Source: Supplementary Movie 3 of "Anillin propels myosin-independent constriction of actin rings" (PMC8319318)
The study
The authors use purified proteins in a flow chamber, with no cells, to ask how anillin, a non-motor protein that crosslinks actin and is enriched in the contractile ring of dividing cells, affects actin filaments. Actin is from rabbit muscle; anillin is human, tagged with GFP.

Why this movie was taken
In this version of the assay no filament is fixed to the glass. Stabilised (phalloidin-treated) actin filaments float freely, and 0.1% methylcellulose keeps them near the coverslip. Anillin-GFP is present at 12 or 120 nM; which one applies to this movie is not stated. One greyscale panel, TIRF microscopy. The signal appears to be the fluorescent label on actin (rhodamine), with anillin not shown, though the caption does not name the channel. The authors take stretches about twice as bright as a single filament to be two filaments lying side by side. The printed clock runs from 00:00 to 00:34, apparently min:s, over 341 frames (about 0.1 s apart). Scale bar 1 µm.

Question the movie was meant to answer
When two free actin filaments meet in the presence of anillin, does their position relative to each other change, and if so, how?

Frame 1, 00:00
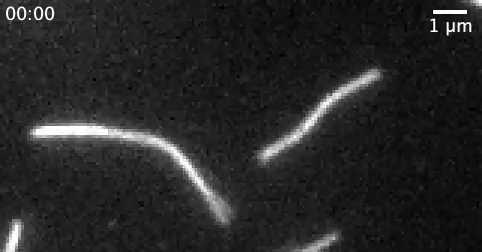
Actin filaments are semiflexible polar polymers, and anillin can bind two of them at once, holding them side by side without consuming ATP. In the contractile ring, myosin is the familiar source of sliding. Here there is no motor, and phalloidin should suppress filament growth and shrinkage, so any directed change in overlap would have to come from the crosslinker, with thermal motion supplying the movement. Because neither filament is anchored, both can diffuse, bend and rotate near the coverslip, where methylcellulose confines them. Methylcellulose can itself push filaments together by crowding, although in bulk actin solutions bundles were reported only above about 0.2% (PMC2443286), twice the amount used here. Crowding is therefore a weaker rival to anillin, but not one this movie excludes.

At the start, the longer object, about 7 µm, probably already contains two filaments: roughly 2 µm at one end is clearly brighter than the rest, as expected for a partial overlap. A single frame cannot say whether a short filament lies along a long one or two filaments overlap at their ends, since the hidden tips are unresolved. Its opposite end is fainter and blurred, probably from thermal fluctuation or drifting away from the glass. A second filament, about 4 µm long and evenly dimmer, is probably single, and lies free some 2 µm away. Its gentle bends fit an unanchored filament. Anillin is not seen, so its place in the overlap is inferred.

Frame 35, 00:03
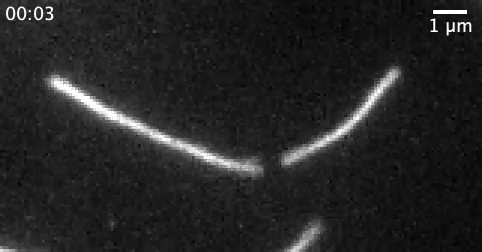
The filaments are still exploring by thermal motion, and no new pair has formed. The long object swings and straightens while staying close to 7 µm, and the 4 µm filament drifts and flexes, its far end briefly smearing as it whips faster than the camera can follow. Bends that come and go within a second fit semiflexible polymers that nothing is holding.

Their facing ends close from about 2 µm to under 1 µm, but with a setback midway: they come near, part, then approach again. That favours chance diffusion in the methylcellulose layer over a pull from anillin, which should need to touch both filaments to act. A third filament also comes near the same end and retreats without joining.

In the long object, the edge of the bright stretch becomes harder to place, but shifting focus could do this. Its steady total length argues against much sliding if it is an end-to-end overlap, though a short filament sliding along a longer one would leave length unchanged.

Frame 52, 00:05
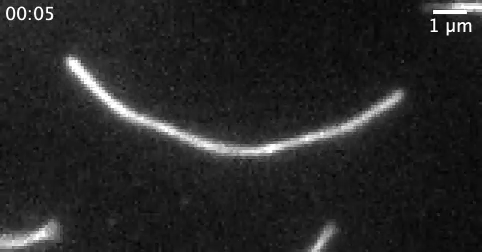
The two free filaments have now met end to end and stayed together, forming the first new pair. The long object's tip swings round toward the other filament at about 00:04, but the two tips remain separate for another 0.4 s; they then come into line within a single 0.1 s step. That abruptness fits a chance thermal encounter followed by capture. A small bright spot at the junction suggests an overlap of 0.3-0.4 µm, close to the resolution limit. The joined length, about 11 µm, is nearly the sum of the separate lengths, so the overlap is still very short.

The filaments then remain aligned and bend as one smooth curve for the rest of the interval, unlike the earlier near misses. Anillin bridging the tips is a likely reason, though methylcellulose crowding could also hold them together. Lengthening of the overlap is not yet measurable.

At the long object's far end, the bright stretch is clearer again and still roughly 2 µm, so that presumed older overlap has not obviously grown.

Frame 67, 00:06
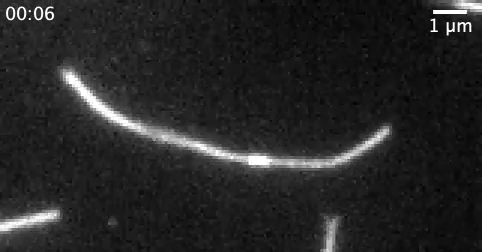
The new overlap between the two filaments is beginning to lengthen, so they appear to be sliding along each other rather than just sticking at their tips. The bright spot at the junction grows from a few tenths of a micrometre to about 0.6 µm, while the joined length falls from about 11 to 10.6 µm. Each measurement is near the error, but together they fit inward sliding.

The spot persists while both arms bend strongly, so the bond survives thermal agitation. With no motor present, thermal motion probably supplies the steps, and a longer overlap, with room for more anillin bridges, would be favoured. Methylcellulose crowding would favour overlap too, so this movie alone cannot assign the drive to anillin.

The older bright stretch at the far end stays near 2 µm. Its tip forks briefly, then closes within about 0.2 s: perhaps two filament ends splaying, or one tip whipping during the exposure.

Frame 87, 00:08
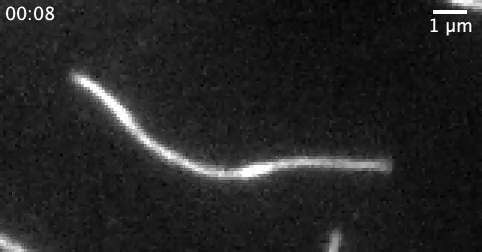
The two filaments keep sliding into each other, and the case for directed overlap growth is stronger than before. The doubly bright junction lengthens from about 0.6 to 1.0 µm, while the dimmer filament's single stretch beyond it shortens by about 0.3 µm and the joined length falls slightly, to about 10.4 µm. These changes agree, as expected if one filament is moving along the other.

Most of the gain seems to come in the first second or so; after that, the differences are within measurement error. The average is about 0.2 µm/s, with no clear retreat. Crosslinks that locked the filaments in register would have stopped this, so any anillin bridges probably detach and rebind, or otherwise yield, while still holding the pair. Thermal steps that add binding sites would then be favoured over steps that lose them, although methylcellulose crowding could bias motion the same way.

The older bright stretch stays near 2 µm, so it shows no comparable sliding.

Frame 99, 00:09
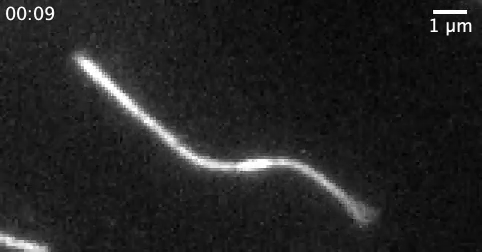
The two filaments stay paired, but their inward sliding has stopped and may be starting to reverse. The new overlap, just under 1 µm at first, reads about 0.85-0.9 µm by the end, while the dimmer filament's single arm is slightly longer and the joined length holds near 10.4 µm. The loss is about 0.1 µm, little more than the measurement error. If thermal steps drive the motion, steps outward are expected as well as inward; a crosslinker that favours overlap would bias them without forbidding reversals. Friction from the bridges could also slow movement either way.

The pair holds together through strong bending. The single filaments curve sharply on either side while the doubled stretch stays straighter, as might be expected if two bridged filaments are stiffer than one.

The dimmer filament's presumably single tip fans out late in the interval, so the earlier fork at the other end was more likely a whipping tip than splaying filaments. The older bright stretch remains roughly 2 µm.

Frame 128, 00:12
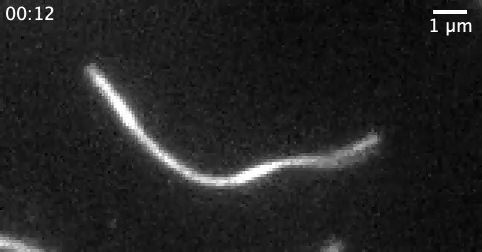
The two filaments slip back a little and then slide together again, so their movement is not one-way. Around 00:10-00:11 the doubled stretch is only about 0.75 µm, down from nearly 1.0 µm before, and the dimmer filament's single arm and the joined length are each longer by 0.1-0.15 µm. From about 00:11.5 the overlap recovers and reaches roughly 1.2-1.3 µm in little over a second, about 0.3 µm/s, while the arm shortens by about 0.4 µm. A retreat followed by a larger advance is what biased diffusion predicts: bridges let thermal steps go both ways, with inward steps winning over time. It argues against a one-way ratchet, and growing friction alone would not explain the restart. Methylcellulose crowding remains a possible contributor to the bias.

The older pair shows mechanics rather than sliding. Around 00:10 the long object kinks sharply about 2 µm from its tip, where the bright stretch ends, as expected at a junction between a stiffer doublet and a single filament. Later its outermost tip looks dimmer than the stretch behind it. A short filament shifting inward could cause this, but so could the tip rising from the glass.

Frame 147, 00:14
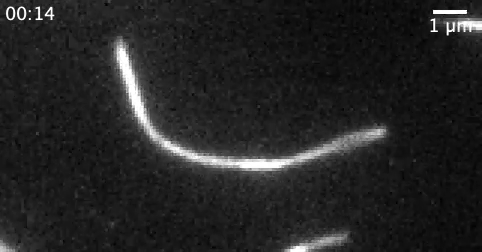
The two filaments remain paired and make a second, smaller excursion before moving inward again. The new overlap eases from about 1.2-1.3 µm to just over 1.0 µm around 00:13, while the dimmer filament's single arm lengthens by about 0.1 µm; by the end the overlap is back to about 1.2 µm, the arm to just over 3 µm and the joined length to about 10.1 µm. This slip is near the error, so it is only probable, but its direction fits the larger one seen before. The bridges seem to hold the pair loosely enough for thermal motion to carry it either way.

Strong bending does not separate the pair. The single arm swings one way and back within about half a second, and the single stretch between the two overlaps briefly bends sharply, while both doubled stretches stay straighter.

In the older pair, the dim outermost tip largely brightens again and the bright stretch is about 2.2 µm. That reversal favours the tip having lifted from the glass over the short filament having shifted inward. Other filaments drift nearby without joining.

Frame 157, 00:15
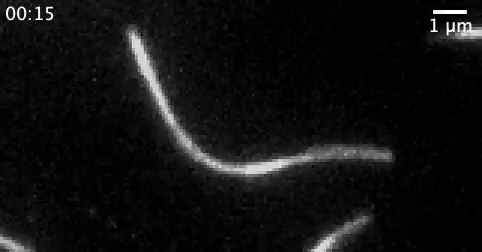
The pair is sliding slowly inward again. Over this second the new overlap grows from about 1.2 to 1.3 µm, the dimmer filament's single arm shortens by about 0.1 µm and the joined length falls to about 10 µm. Each change is small, but all three agree and continue the advance that began around 00:14, so this is no hold. The rate is roughly 0.1 µm/s, and the arms swing throughout without undoing it.

The older doublet takes on an S-shaped curve for a moment around 00:15, then largely straightens within about 0.2 s, and the new overlap follows a gentle arc. Doubling therefore does not make these stretches rigid, and the earlier impression that they stay straighter holds only loosely. When a doublet bends, its filaments must shear slightly past each other. Compliant or rapidly rebinding bridges, probably anillin, would permit that, and the same looseness would allow the sliding seen here. The older bright stretch remains a little over 2 µm.

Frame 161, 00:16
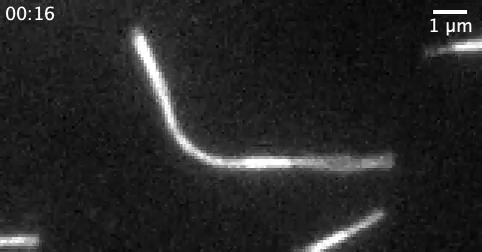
The pair probably continues its slow inward sliding. Over about 0.4 s the new overlap reads 1.3-1.4 µm and the joined length just under 10 µm, each continuing the trend of the previous second, although the change within so short a time is below the error. The dimmer filament's single arm stays near 3 µm. The field only returns to its usual brightness after one dim frame, so this is no sign of extra filaments joining.

Thermal bending continues without loosening the pair. The single arm changes from a gentle arch to nearly straight, while the strongest curvature settles in the single stretch between the two overlaps, leaving both doublets fairly straight. That fits single filaments being the easier place to bend, although the S-shape seen just before shows the doublets can bend too. The bridges, probably anillin, hold through these changes in shape. The older bright stretch still shows no clear sliding.

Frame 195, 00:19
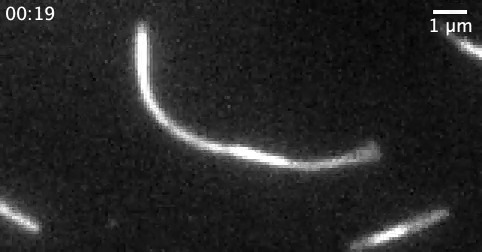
The pair completes its inward advance and then pauses. The new overlap lengthens from about 1.35 to 1.6 µm by 00:17, near 0.2 µm/s, then gains less than 0.1 µm in the next two seconds; meanwhile the dimmer filament's single arm shortens from about 3.0 to 2.75 µm and the joined length from about 9.9 to 9.6 µm. The moving phase is as fast as the first advance, although the overlap is now more than twice as long. Friction that simply rises with the number of bridges would have slowed it, so the stops and starts look more like chance, or like local sticking.

Bending does not undo the gain: the arm curls up and relaxes, and the single stretch between the overlaps blurs and dims briefly, probably from rapid motion or lifting off the glass, without the overlap slipping back. The older bright stretch remains a little over 2 µm.

A neighbouring object about 3 µm long swings fully into view, its tip passing about 1 µm from the arm, with a brighter middle and dimmer ends, as expected for another partly overlapped pair. It tumbles as one unit and does not join the main pair.

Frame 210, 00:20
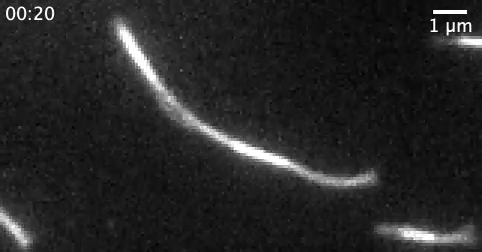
The main pair stays close to the pause that began around 00:17, and any further sliding is barely separable from measurement error. The new overlap reads about 1.65-1.75 µm and the dimmer filament's single arm about 2.65-2.75 µm, a shift of well under 0.1 µm in 1.5 s that leans inward. Slow creep may be continuing. The last gain has not been lost.

Thermal bending is strongest in the single stretch between the overlaps. It kinks sharply just beyond the older doublet, then opens within a few tenths of a second. It twice broadens and dims, and the free arm briefly fans out before sharpening again. These reversals fit rapid motion rather than filaments separating. The bridges, probably anillin, hold throughout.

The older doublet remains a little over 2 µm. The neighbouring object keeps its bright middle, about 1 µm long, and dimmer ends as it turns, which strengthens the case for a partly overlapped pair, with no clear sliding yet.

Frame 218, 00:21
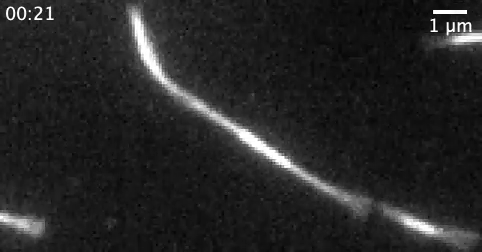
The main pair slides little in this interval, while its free arm nears a possible second encounter. The neighbouring, presumably partly overlapped pair swings into line with the arm, and the gap between their tips closes from about 1.5 µm to roughly 0.3 µm. Most of this happens in the first few tenths of a second, followed by jitter around half a micrometre. A dark gap remains and the arm's tip is blurred by motion, so no capture is visible yet. As before the first joining, chance diffusion near the glass is the likely cause; anillin could act only once it touches both filaments.

Within the main pair, the new overlap reads about 1.8 µm and the arm about 2.6 µm, a little further inward than before but within the error. The chain bends sharply where the older doublet ends, and the new overlap briefly arches before straightening, all without slipping back. Joined length is about 9.5 µm, below the 11 µm at first contact, so the net sliding gained so far has been retained.

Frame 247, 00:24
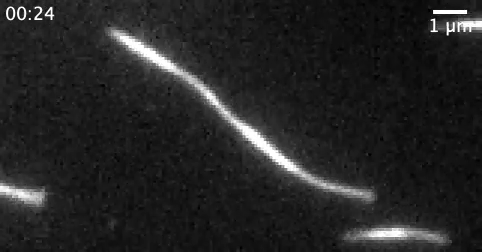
The free arm and the neighbouring pair meet repeatedly but fail to bind. Their tips touch, as far as can be resolved, twice around 00:22, separate by about 1 µm, then touch on and off from about 00:23.4 to 00:24. They part within 0.1 s of the last contact and end a little over 1 µm apart. Contact is therefore not enough for capture: the tips may have been at different heights, or too briefly or poorly aligned for anillin bridges to form. Methylcellulose crowding did not hold them together either.

The main pair creeps inward. Its new overlap grows from about 1.8 to 2.0 µm, the arm shortens to about 2.4 µm and the joined length to about 9.3 µm, less than 0.1 µm/s but consistent in all three. The chain bends almost to a right angle just past the older doublet, then relaxes and reverses its curve, without the overlap retreating. The single stretch blurs and sharpens again, as expected for rapid thermal motion. Neither the older doublet nor the neighbouring pair clearly slides.

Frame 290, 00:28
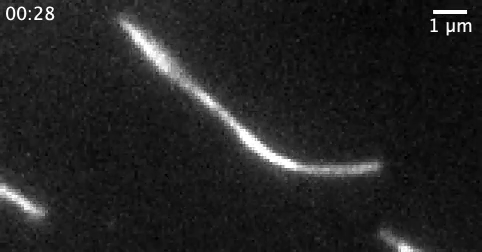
The main pair is in a long hold. Over about 4 s, the new overlap stays near 2.0 µm, the free arm near 2.4 µm and the joined length near 9.3 µm. The creep of the preceding seconds would have added about 0.3 µm, enough to detect, so it has stopped. More bridges in a longer overlap would raise friction, which fits this, but another chance pause remains possible.

The pair also does not slip back, even as the chain kinks sharply just beyond the older doublet around 00:26 and then relaxes. That doublet's inner edge stays a little over 2 µm from its tip; its final broadening and dimming is more likely rapid motion than filaments separating.

The neighbouring pair swings its tip against the free arm's tip several times between about 00:27.0 and 00:27.8, close enough that no gap is resolved, then drifts some 2 µm away. This second run of contacts also fails to bind. Each lasts only a few tenths of a second and most meet at a steep angle, so there may have been too little alignment for bridges to form, although a difference in height could also keep them apart.

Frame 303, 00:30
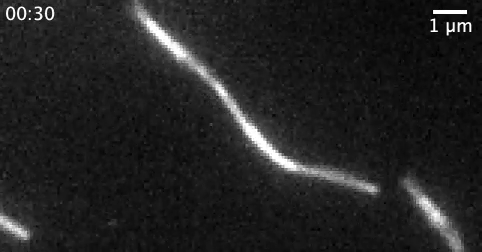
The main pair is still in its long hold, now about 6 s, well short of full overlap. The new overlap stays at about 2.0 µm and the free arm at about 2.4 µm, with no trend beyond the scatter. Because that arm, and the single stretch beyond the overlap, could still pair, the filaments have not run out of room to slide. Friction from accumulated bridges, probably anillin, is a reasonable candidate, but the pair has restarted after earlier pauses, so a chance pause remains possible.

The older doublet sharpens again within about half a second, bends into an arc and straightens, while staying a little over 2 µm. This supports rapid motion, not separation, as the cause of its earlier broadening. The arm's tip and the neighbouring pair's tip each fan out briefly too, as expected for ends whipping freely.

The neighbouring pair swings back from about 2 µm to 0.7 µm from the arm, then wanders between about 1 and 1.6 µm without touching it. That irregular approach again fits diffusion, not a pull across the gap.

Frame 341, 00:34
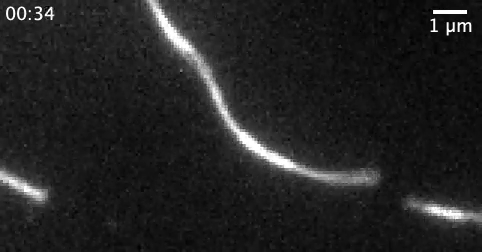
The main pair ends the movie still bound and still holding, at partial overlap. The new overlap stays near 1.9-2.0 µm and the free arm near 2.5 µm; a possible slip of less than 0.1 µm in the last second is within the error. Joined length can no longer be followed because the older end leaves the field. The hold now lasts about 10 s. Growing friction from more bridges remains a reasonable guess, but a chance pause is not excluded.

Thermal bending continues: the older doublet blurs and sharpens within a second, and the chain passes from a smooth arc to a kink just beyond it. The neighbouring pair wanders between about 0.8 and 2.5 µm from the arm without binding.

Over the whole movie, two free filaments met by chance, then slid from a tip contact to roughly 2 µm of overlap by 00:24. They advanced in bursts, slipped back by about 0.2 µm around 00:10 and probably by less around 00:13, and each time advanced further. No motor is present, so diffusion biased toward overlap, probably by anillin binding, is a likely mechanism. In other work human anillin prefers bundled actin over single filaments (PMC12402178), which would give such a bias. Nothing in this movie alone excludes a contribution from methylcellulose crowding.

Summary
Anillin can bridge two actin filaments without consuming ATP. With no motor here and growth suppressed by phalloidin, the available movement is thermal, and bridging could bias it toward greater overlap. From 00:00 to about 00:04, two unanchored objects, about 7 and 4.4 µm long, diffuse near the glass. The longer probably already contains a doublet about 2 µm long. Their tips join at about 00:04.5. The new doubly bright overlap grows to nearly 1.0 µm by 00:08, slips back to about 0.75 µm around 00:10–00:11, reaches 1.2–1.3 µm by 00:12.7, probably eases back slightly around 00:13, advances to 1.6 µm by 00:17, and creeps to about 2 µm by 00:24. Joined length falls from about 11 to 9.3 µm. The pair then holds for 10 s. The arm plus overlap stays near 4.4 µm, matching the original dimmer filament, so the filaments slide rather than shorten. The older doublet stays near 2 µm, and a neighbouring pair touches the arm repeatedly without binding.

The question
Yes, their relative position changes. After meeting tip to tip, the filaments slide so that their overlap increases, with pauses and at least one clear reversal, from 0.3–0.4 µm to about 2 µm. They stop well short of full overlap. The frames at 00:08, 00:17 and 00:24 show the brighter overlap lengthening as the dimmer filament's free arm shortens; those around 00:10–00:11 show it briefly shorter; 00:34 shows the gain retained. Backward and forward steps with a net inward drift are what biased diffusion predicts. The movie answers the descriptive question clearly, though for one pair. It answers only partly whether anillin is responsible, because anillin is not shown. The paper's anillin-free movie (Supplementary Movie 4) helps: in it filaments cross and part for about 80 s with no rise in the share of doubly bright filament. Its caption does not say whether methylcellulose was present. In bulk actin solutions methylcellulose bundled filaments only above 0.2% (PMC2443286), so crowding at 0.1% is a weaker explanation, though not excluded. Filament polarity is also unknown.

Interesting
First, sliding stops near 2 µm for 10 s, although single-filament stretches remain on both sides. Friction from accumulated bridges could explain this, but the advance at 00:14–00:17 was about as fast, near 0.2 µm/s, as the first one despite a longer overlap. Friction that simply rises with length is therefore doubtful. The hold is well supported; its cause is a guess. Imaging anillin-GFP together with actin, across anillin concentrations and longer movies, would test whether bridge number sets the speed.

Second, one tip encounter leads to lasting binding while the neighbouring pair's contacts, around 00:22–00:24 and again at 00:27, fail. Polarity, alignment, height above the glass, contact time or local anillin could decide capture. I am confident of the difference but not its cause. Polarity-marked filaments and many scored encounters, with and without anillin, would help.

Third, from about 00:13 to 00:20 the sharpest bends lie in the single stretch between the overlaps, often just beyond the older doublet. Yet doublets also curve (00:15, 00:21), and the free arm, also single, is on average no more bent than they are. Bridges may stiffen pairs while allowing internal shear, but the evidence for stiffening is weak. Measuring curvature fluctuations in single and doubled stretches, with anillin or with crowding alone, would test this.

